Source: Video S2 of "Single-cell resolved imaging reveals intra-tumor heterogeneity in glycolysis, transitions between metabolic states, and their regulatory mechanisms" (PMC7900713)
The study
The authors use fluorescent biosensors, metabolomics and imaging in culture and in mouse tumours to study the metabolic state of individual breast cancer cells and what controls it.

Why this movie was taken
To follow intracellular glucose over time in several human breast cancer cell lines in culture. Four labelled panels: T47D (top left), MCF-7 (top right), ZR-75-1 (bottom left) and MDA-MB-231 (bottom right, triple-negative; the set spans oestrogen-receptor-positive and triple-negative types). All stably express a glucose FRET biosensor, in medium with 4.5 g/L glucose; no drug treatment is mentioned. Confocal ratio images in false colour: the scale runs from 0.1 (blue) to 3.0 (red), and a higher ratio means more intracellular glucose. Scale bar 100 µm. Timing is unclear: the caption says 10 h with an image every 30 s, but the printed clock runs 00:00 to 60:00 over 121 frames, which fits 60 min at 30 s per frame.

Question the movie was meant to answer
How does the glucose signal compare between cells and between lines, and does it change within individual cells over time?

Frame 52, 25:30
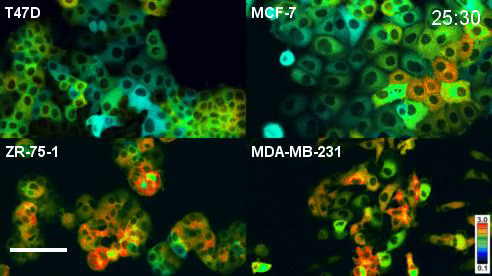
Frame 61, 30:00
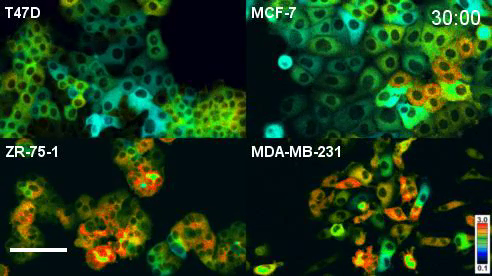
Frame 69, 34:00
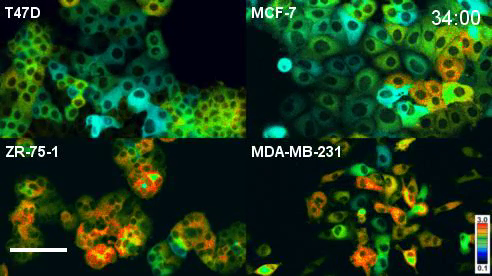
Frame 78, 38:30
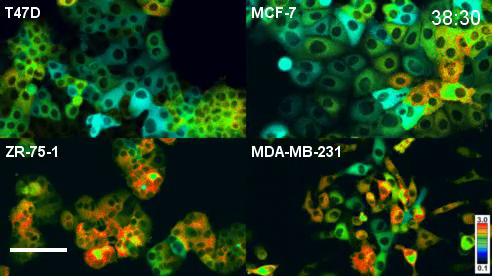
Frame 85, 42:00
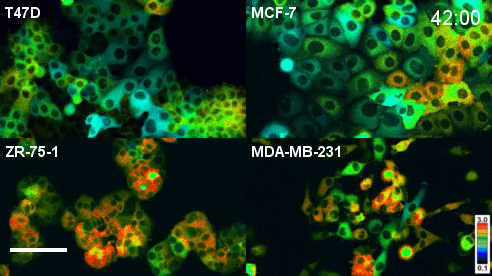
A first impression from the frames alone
Glucose reversals in cells of different lines cluster in time: high near 24:00-26:00, low near 30:00-36:00, higher again near 42:00-45:00. Seen: the T47D cell peaks near 24:00 and is low by 30:00. The MCF-7 cell below the hot group peaks near 25:30, is low from about 30:00 to 38:30 and intermediate again by 42:00-44:30. The MDA-MB-231 upper-edge cell is higher near 25:30, lowest near 34:00 and intermediate by 42:00. Its neighbour is lowest near 36:00 and rising by 42:00, and a ZR-75-1 cell starts to rise near 42:00. Most neighbours do not follow, and one outer-edge MDA-MB-231 cell has an extra rise at 34:00, so this is not a global ratio shift. Inference: if the wells were imaged together, a mild shared disturbance (temperature, evaporation, focus, illumination) could tip only cells close to a switching point. Chance, and selection of noticed cells, could also produce it.

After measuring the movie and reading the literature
Glucose reversals in separate cell lines show no clustering
A few breast cancer cells really do lose and regain glucose-sensor signal during the movie, but among the cells that could be tracked the claimed high-low-high timing is no commoner than its opposite, so a shared trigger across the four lines is not supported.

The first reader saw single cells in four breast cancer lines rise, fall and rise again in their glucose signal, and proposed that these reversals gather in time, as if a shared disturbance had tipped cells near a switching point. Some swings are real; the gathering is not supported. The decisive controls (acquisition logs, raw channels, a glucose-insensitive sensor) could not be run from the movie.

Of eight named cells, three show a peak, fall and at least partial return: the flat T47D cell (1.27, 0.97, 1.10), the lower MCF-7 cell (1.57, 1.22, 1.48) and the upper MDA-MB-231 cell (1.72, 0.96, return by eye). Two fall from a plateau and recover, the ZR-75-1 cell has neither peak nor dip, and two have late traces spoiled by neighbours. The first three also cycle outside the claimed windows.

I then followed what could be followed: 380 clusters, only 37 of them in the motile MDA-MB-231 panel. The colour decoding recovers the imposed glucose withdrawal in Video S1. The claimed high-low-high sequence occurs in 12 of 380 clusters, its opposite in 13, and surrogates give 13.4 (p=0.61). Claimed windows hold 13.1% of turning points against 15.1% expected (p=0.82). Peaks do predominate in the early window (29 v 14), but they also do so, 46 to 22, in the supposed trough.

Some measurements lean the other way. The T47D and upper MDA-MB-231 cells match at r=0.89, although 3.2% of cross-panel pairs match as well. MCF-7 tiles show ten claimed and no opposite patterns. Any-time synchrony is marginal and setting-dependent (p 0.03-0.51). A disturbance touching under about a tenth of cells would often be missed.

The time base matters. A MCF-7 cell is round by frame 10 and divides by 28, and 121 frames at 5 min is exactly the stated 10 h. I infer 5 min per frame, against the caption's 30 s, so each fall or rise probably lasts an hour or two.

The best account is slow, uncoordinated fluctuation plus selection of conspicuous cells; what causes each reversal is untested. The source already reports and plots such fluctuation, without timing across lines or a statement that the dishes were imaged together; its D183A sensor appears only in a growth curve. Asynchronous metabolic pulses in mammary cells are known with other reporters (PMC5730373).

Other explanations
1. Mild shared disturbance (temperature, evaporation, focus) tipping near-threshold cells (about 5%). For: any-time synchrony at some settings, p 0.02-0.05. Against: claimed pattern 12 v 13 of 380, not robust, pooled variance not above panel-shift null, p=0.28. Needs logs and proof of joint imaging; Methods passages describe glass-bottom dishes and do not say the lines were imaged together.
2. Global ratio or display shift, bleaching, splice (under 5%). Panel-mean detrended SD 0.008-0.035; no duplicate frames and no frame-difference jump in the window. ZR-75-1 does drift slowly warmer over the movie, which is not a reversal.
3. Division-linked dips: seen in one MCF-7 cell, frames 8-38, and Fig 2C plots a dip at mitosis. The named T47D, ZR-75-1 and MDA-MB-231 cells are not rounded at the dip. Divisions were not counted systematically.
4. Overlap, z-movement or track mixing: likely in 2 of 8 named cells (MDA-MB-231 dim and outer); not evident in the static T47D cell.
5. Neighbour coupling inside a panel, for example MCF-7: pooled variance exceeds independent shifts (0.0090 v 0.0027), and the two adjacent bright MCF-7 cells dip together; but one cell can give several clusters or tiles, so this is untested.

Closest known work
PMC7900713 (source, opened): same cells, sensor and movie; reports single-cell fluctuation and line-specific variance; does not test timing across lines.
PMC5730373 (Hung et al. 2017, eLife; opened, passages read) is the nearest outside paper: single mammary epithelial cells show AMPK pulses that are asynchronous among cells under iodoacetate; under oligomycin at 17 mM glucose the average period is about 2.5 h, first synchronous then desynchronised. They argue that asynchrony speaks against environmental artefact. Differs: AMPK/NADH reporters, MCF10A, mostly with inhibitors.
PMC10419005 (opened, passages read): NADH oscillations in single HeLa/DU145 cells, poorly synchronised; 0.005-0.07 Hz, seconds to minutes, usually after starvation.
PMC8933717, PMC5122899 (search openings only): glucose FRET imaging in adipocytes and spheroids.
Left as new: nothing positive. Only the negative check of cross-line timing in this one movie is not in the papers I read.

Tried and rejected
A per-panel circular-shift test gave p=0.048-0.053 for any-time synchrony, but peaks cannot be scored near the ends, which favours false agreement; trend-preserving phase-randomised surrogates replaced it (p=0.02-0.10) and a 12-setting sweep gave p=0.03-0.51. A flat-rate expectation suggested extra peaks at 45-57 (42 v 27), but the excess continues into 61-73, where the claim needs troughs. Max/min in wide windows gave 25 high-low-high clusters at the claimed time and 32-40 at many other offsets; some offsets give fewer, as low as 10. Contaminated or out-of-field MDA-MB-231 tracks were discounted in the named-cell reading; 55 of 105 MDA-MB-231 seeds failed tracking. Video S3 magnification is too low to follow single cells by eye. Not measured: raw channels, logs, D183A control.

